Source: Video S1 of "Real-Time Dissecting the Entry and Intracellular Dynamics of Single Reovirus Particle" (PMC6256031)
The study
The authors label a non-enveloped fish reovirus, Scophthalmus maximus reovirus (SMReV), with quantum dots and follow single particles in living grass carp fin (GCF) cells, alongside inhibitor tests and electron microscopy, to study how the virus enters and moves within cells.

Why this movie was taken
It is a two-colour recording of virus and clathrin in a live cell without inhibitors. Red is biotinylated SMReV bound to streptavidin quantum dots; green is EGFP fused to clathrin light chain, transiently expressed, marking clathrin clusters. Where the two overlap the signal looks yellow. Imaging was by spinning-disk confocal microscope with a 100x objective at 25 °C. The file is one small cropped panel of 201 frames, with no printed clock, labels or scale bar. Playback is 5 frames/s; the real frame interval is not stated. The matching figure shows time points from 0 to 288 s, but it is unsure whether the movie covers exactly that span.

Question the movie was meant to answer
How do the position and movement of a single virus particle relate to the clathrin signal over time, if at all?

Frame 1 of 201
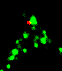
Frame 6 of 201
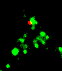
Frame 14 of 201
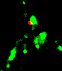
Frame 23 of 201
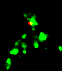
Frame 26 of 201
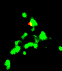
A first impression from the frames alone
The virus crosses its compartment in projection, from one flank past the midline. Seen in frames: the particle starts on one flank of the core (1-62), moves into it (86-121), lies nearer the middle at 161-178, and at 189-195 is slightly past the midline, beside the margin facing the upper neighbouring body. My earlier notes called the later reappearances 'the same place', but over the whole movie the virus moves farther sideways than the core does. This sideways shift continues after the joint advance stops near 130. Inference: the particle may slide around the coated membrane, drift inside a lumen, or ride on a compartment that rotates. Simple dimming of a fixed spot would not shift its centre this way, although the core's changing outline moves its centroid and accounts for part of the shift.

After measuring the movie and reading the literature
Virus moves inside clathrin patch; patch shifts past
In one recorded event, a fish-reovirus particle moves from the side of a large clathrin-labelled patch to inside it, and ends slightly past its middle only because the patch then shifts and spreads while the virus stays still.

This is one particle in one movie, and the mechanism cannot be tested: no membrane marker, z-stack or second landmark exists, and the other two movies lack clathrin.

The observed path is in the pixels. In frames 1-62 the virus is left of the core's midline in 62 of 62 frames, by 3.3 px. It moves to -1.7 px at 86-122, -0.9 at 161-170 and +0.7 at 189-200, where 9 of 10 measurable frames lie right of the midline. Threshold changes and an inscribed-circle centre give the same trend. Fading cannot produce it: the spot's right edge advances 4-5 px while the spot shrinks, and simulated shrinking moves its centre by 0.5 px at most.

The path has two parts. Until about frame 165 the virus itself moves inward, gaining about 2 px on the core, and overlap with green rises from 0.44 to 1.00 by frame 97. After that the virus is still (slope 0.00 px/frame) while the core moves left (-0.07 px/frame). Its left edge moves 3 px and its right edge only 1 px, so the green body mainly spreads or merges leftward. I first took the crossing as an effect of a joining lower-left lobe. The test went against this: with that lobe excluded, the virus still ends 0.5-0.8 px past the middle in 8-9 of 10 frames. It also gets nearer the right and upper-right margins. A small real displacement therefore remains possible.

Against making more of it: 0.5-0.8 px is below 0.1 um; the late spot is mostly 1-4 pixels in a clipped channel; and raw left and right margins are nearly equal at the end, 4.7 and 4.0 px.

The bearing turns about 140 degrees around the upper side, which could suggest rotation or sliding. But the body is 0.8-0.9 um wide, changes lobes, and joins others at frames 126-145. I infer a group of clathrin structures or a plaque; plaques are known to exceed the diffraction limit and change shape.

The paper reports the approach and coating, and Figure 3B draws the inward position, near the midline at 288 s. It says nothing about position within the body. Joining pre-existing clathrin is known for dengue virus. What is left is a small relative shift in one event. On a clock matched by eye, full overlap is near 140 s, later than the stated 36-48 s.

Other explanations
- Virus sliding along, or drifting within, one compartment (whole path): 0.15. For: real relative motion before frame 165 and a late relative shift that survives lobe removal. Against: virus still after 165; one continuous membrane compartment not shown.
- One rigid compartment rotating with the virus: 0.10. For: bearing from the inscribed-circle centre swings from -151 through 180 to +68 degrees, about 140 degrees. Against: the body is not rigid, lobes come and go, and no second landmark could be followed, so rotation was not tested.
- Late specks are noise or a different quantum dot: 0.05. For: stray red spots at frames 25, 31 and 58. Against: late specks recur in one small area for 40 frames, and Figure 3B shows a larger spot there at 240.7 and 288 s.
- Dimming of a fixed spot: 0.02. Against: edge advance and simulation. It may explain the small flickering late spot.
- Channel misregistration or stage drift: 0.03. Against: a constant offset cannot change with time and common drift cancels. A changing offset cannot be tested, as no bead or two-colour fixed mark is present.

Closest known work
Nearest: PMC6256031 (source, opened): same event, reports approach and coating and draws the inward position. Left as new: only that the relative position continues to a 0.5-0.8 px offset past the midline while the virus is still, in one event.
- PMC2592694 (opened passages): 92% of dengue particles move along the surface and join a pre-existing clathrin-coated pit. Same: sideways arrival at existing clathrin. Differs: enveloped virus; passages read give no position within the clathrin spot.
- PMC2731173 (opened passages): clathrin plaques often exceed the diffraction limit and change shape during long lifetimes. Same kind of green body; passages read track no virus in them.
- PMC2667253 (opened passages): vesicular stomatitis virus enters in partly coated vesicles formed close to or under the virus. Differs: clathrin nucleates at the virus.
- PMC5638882 (opened passages): gold nanorods rotate on the membrane and become quiet in coated pits. Differs: rotation of the cargo itself.
- PMC11304332 (opened passages): endosomes with nanorods rotate in transport; a lead for the rotation rival.
- PMC6062606 (opened passages): clathrin on endosome microdomains; context only.

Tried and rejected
- Rejected: the crossing is purely a centroid effect of the joining lower-left lobe. It persists for main lobe, upper rows and same rows, 8-9 of 10 frames.
- Rejected: fixed-spot dimming.
- Rejected: duplicated frames; no adjacent identical frames.
- Weak: patch registration, with correlation 0.89-0.94 at frames 121-152, so long-range identity of the core is uncertain.
- Not possible: intensity or subpixel tracking (clipped red); clathrin control in other movies; test of rotation or changing channel offset (no landmark).

